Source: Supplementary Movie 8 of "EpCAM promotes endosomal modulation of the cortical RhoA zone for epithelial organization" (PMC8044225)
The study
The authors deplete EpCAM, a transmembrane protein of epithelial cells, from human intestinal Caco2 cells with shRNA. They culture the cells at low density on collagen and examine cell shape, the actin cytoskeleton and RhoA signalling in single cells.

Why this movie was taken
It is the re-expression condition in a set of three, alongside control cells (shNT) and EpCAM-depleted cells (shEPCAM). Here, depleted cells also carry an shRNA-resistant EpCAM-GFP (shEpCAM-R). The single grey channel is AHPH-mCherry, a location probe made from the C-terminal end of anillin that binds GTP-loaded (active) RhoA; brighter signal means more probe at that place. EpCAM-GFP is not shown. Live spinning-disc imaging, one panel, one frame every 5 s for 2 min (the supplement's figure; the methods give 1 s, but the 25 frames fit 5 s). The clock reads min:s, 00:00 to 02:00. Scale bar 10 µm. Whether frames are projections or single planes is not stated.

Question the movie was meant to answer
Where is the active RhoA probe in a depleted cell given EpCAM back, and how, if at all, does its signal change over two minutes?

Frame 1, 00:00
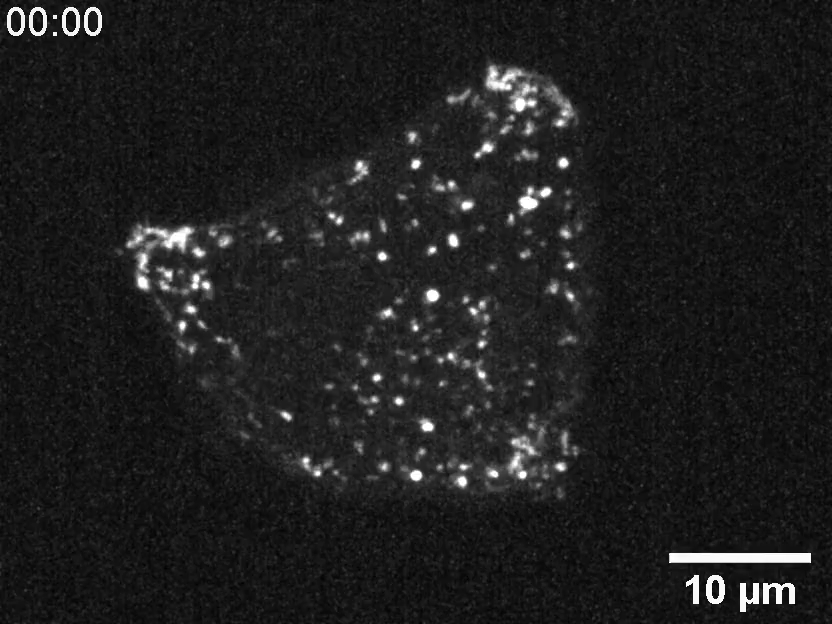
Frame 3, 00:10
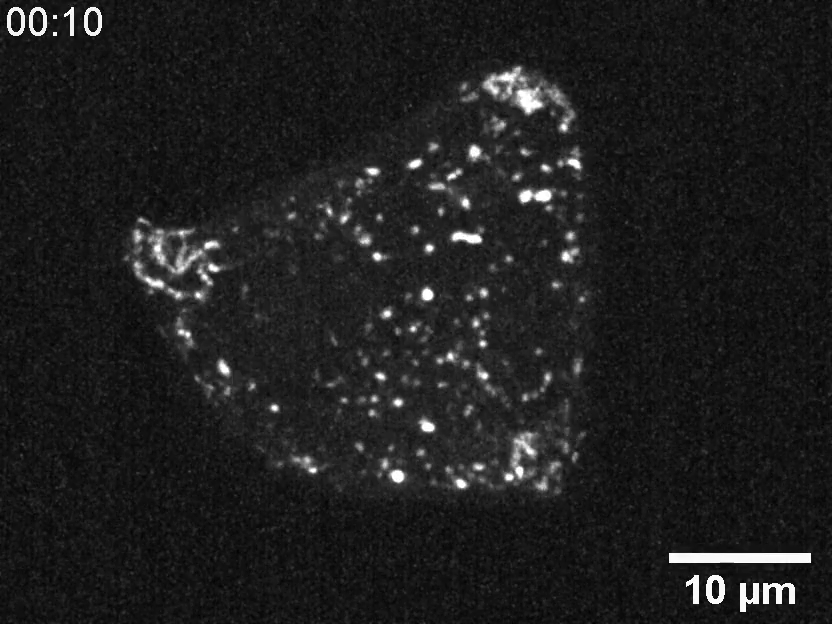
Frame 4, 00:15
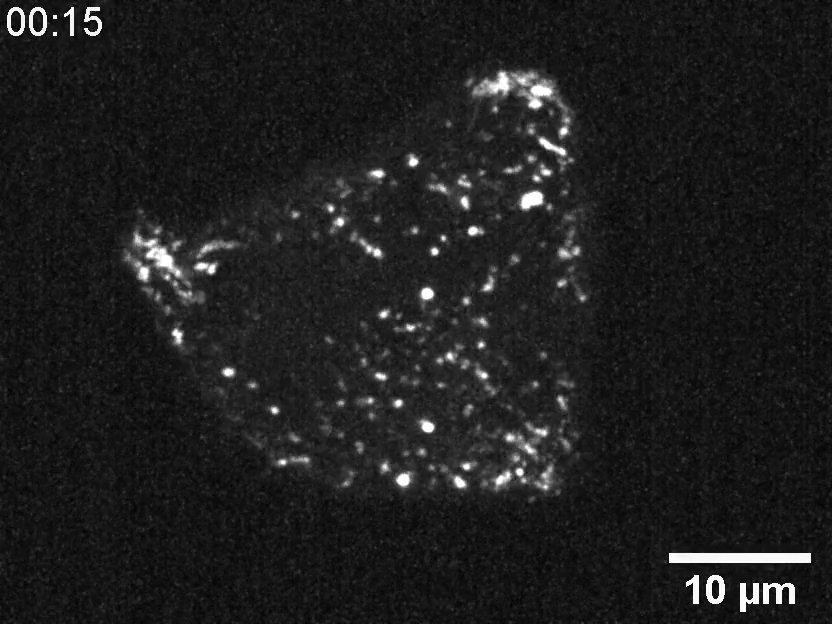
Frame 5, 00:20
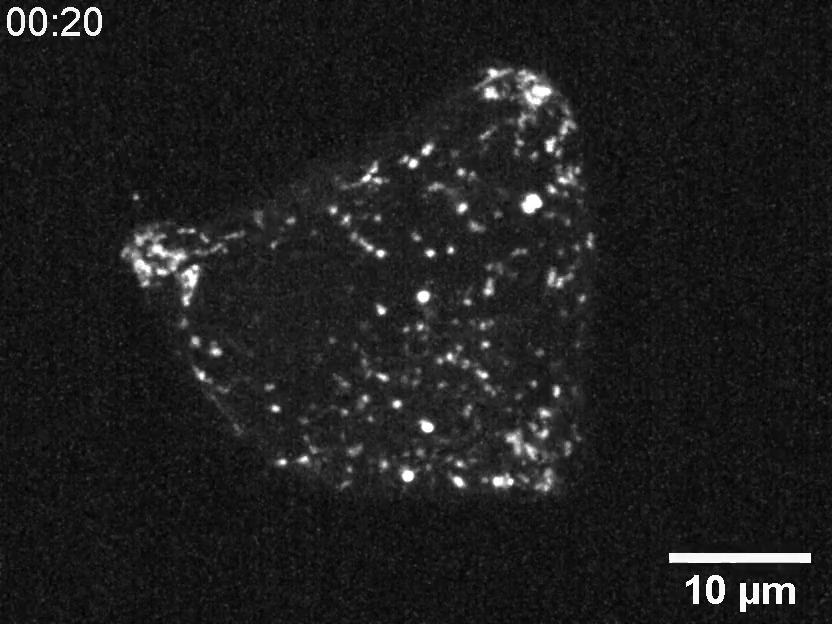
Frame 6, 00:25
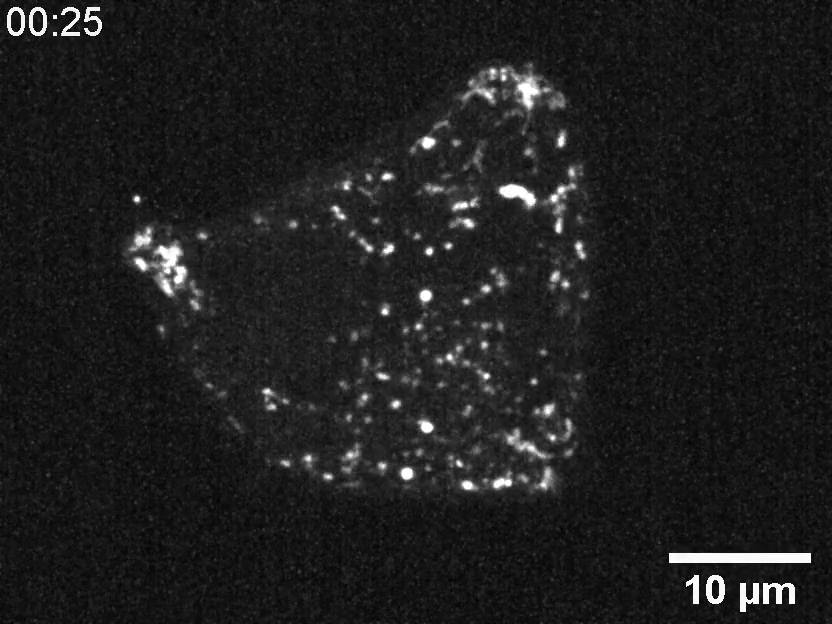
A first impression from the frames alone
Two distant corners lose probe almost in parallel although their fine patterns change independently. Frames: by the notes' measurements, the side and upper corners each held about three quarters of their starting signal at 00:35, two thirds at 00:45, about 60% at 00:55 and a fifth at 02:00. Their ribbons, wedges and meshes never rearranged in step. The core kept about 70% and the neighbouring margin over 80%. Inference: local RhoA switching or folding sets the pattern within each corner, while something shared by both corners sets the decline. That could be falling cell-wide tension or RhoA activation, a response to illumination, or slow loss of focus at the raised or thin corners. The curves do part in places (01:05, 01:30), so the coupling is loose.

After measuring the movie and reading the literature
Cell corners lose Rho probe, not clearly together
In one rescued cell, two far-apart corners lose most of a reporter for active RhoA within two minutes, beyond what bleaching explains, but as whole corners they fade on different schedules, so a shared control is neither shown nor excluded.

What cannot be tested comes first. There is one rescue cell, with no z-stack, membrane marker or second light dose. My test for coupling is weak: it would detect shared fluctuations as large as each corner's own only about half the time.

What is seen: in 1 of 1 rescue cell, the side and upper corners begin packed with ribbons, meshes and puncta of the active-RhoA probe and are nearly empty at two minutes. Raw signal ends at 0.21 and 0.25, against 0.76 for the core and 0.78 for the adjacent margin. Corrected for bleaching, the corners end at 0.32 and 0.38 while core, margin and bottom edge end at 1.09-1.26. A third corner falls to 0.60. Spot number falls to a third in the side corner and half in the upper. In the side corner the remaining spots also dim by about half, so loss of structures is not the whole story there.

Near-parallel loss does not hold for the corners as the reader described them. The side fades steadily from about 35 s; the upper corner stays near 0.8-0.9 until about 65 s and collapses mainly after 95 s. At 01:35 they stand at 0.43 and 0.83. The gap survives shifted regions and different bleaching assumptions. Residuals show no robust positive link, and a high raw correlation is common between declining patches.

Some results go the other way. The left half of the upper corner falls much like the upper half of the side corner until 00:55, and much of the divergence is a transient brightening of the right half of the upper corner. Side and lower-right corners correlate under one form of detrending only. A shared slow cause with unequal delays therefore remains possible, about 0.25. I favour separately timed local endings, about 0.45, on balance rather than by proof.

Lifting of thin corners, about 0.18, is not excluded. Sharpness is steady where a 1 px blur would show, but an optical section can dim a structure without blurring it, and the paper's xz views place AHPH puncta above the substrate.

None of four other AHPH cells shows the loss (0 of 11 regions), but none is a rescue cell, so EpCAM cannot be credited or blamed.

The paper reports speed, not corner intensity; Fig. 6d shows this cell mid-decline without comment. Local minute-scale Rho activity at retracting edges is known (PMC11378911). What remains new is a description of one cell. The finding is real in part, ordinary, and its inference of shared control is unsupported but not refuted.

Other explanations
1) Shared cell-wide cause (tension, Rho activation, light) with unequal delays: about 0.25. For: 3 of 3 corners end lower; matching early fall of two half-corners; fibroblasts relax within a minute of mCherry-band light (PMC4686977). Against: whole-corner schedules differ; no robust positive residual link; rest of the cell unchanged; 0 of 4 other cells show it, though light doses are not stated. 
2) Loss of focus or lifting of thin corners: about 0.18. Against: sharpness steady (side 0.23-0.30, upper 0.20-0.25) whereas a 1 px control blur gives 0.19; neighbouring margin and bottom edge keep signal. For: corner haze also falls to about 0.3 raw; the side tip looks diffuse late; median spot brightness in the side corner drops from 101 to 46 after correction; xz views of control cells show AHPH puncta above the substrate (Fig. 7b, d), so a single section could lose them. An optical section may dim without blurring, so the sharpness test does not exclude lifting. 
3) Selecting bright patches that regress: about 0.08. Initial brightness predicts loss here (r -0.33) and in control (-0.37), but the 5th percentile of block ratios is 0.49 here and 0.72 in control. 
4) Bleaching alone: about 0.02; core and margins exceed 1 after correction.

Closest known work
Nearest: PMC11378911 (passages opened). Rho activity in single endothelial cells is local, pulsatile at the edge and tied to retraction on a minute scale. Same: local rise and fall at edges. Differs: FRET sensors plus a location probe, geometry considered, no account of several corners emptying. 
PMC8044225 (opened): same cell; reports speed, not corner loss. 
PMC10724141 (passages opened): Rho sensor rises in local retraction in A431 cells, with a volume marker. 
PMC13279283 (passages opened): distant regions coupled by membrane tension, anillin-based Rho probe; optogenetically induced front-to-back activation, not joint loss. 
PMC4686977 (passages opened): mCherry-band light relaxes contractility; no Rho probe. 
PMC4766498, PMC8445605 (not opened, abstracts only). 
Left as new: only the description that in 1 of 1 rescue cell the corners lose probe while edges and core do not.

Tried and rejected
Bleaching only (core and margin rule it out). Whole-cell focus drift (steady sharpness, blur control, bright neighbouring edges); local lifting not rejected. Transfer into the rest of the cell: no net gain (1.01), though some edge sectors gain 1.5-1.85-fold, so local transfer is possible. Raw corner correlation (0.85) as evidence of coupling: distant declining patches of the same cell give median 0.60, 95th percentile 0.90. Residual correlation with phase-randomised null at three detrending orders, plus a power test: excludes only strong coupling. Fixed bright puncta as bleaching standard: saturated.

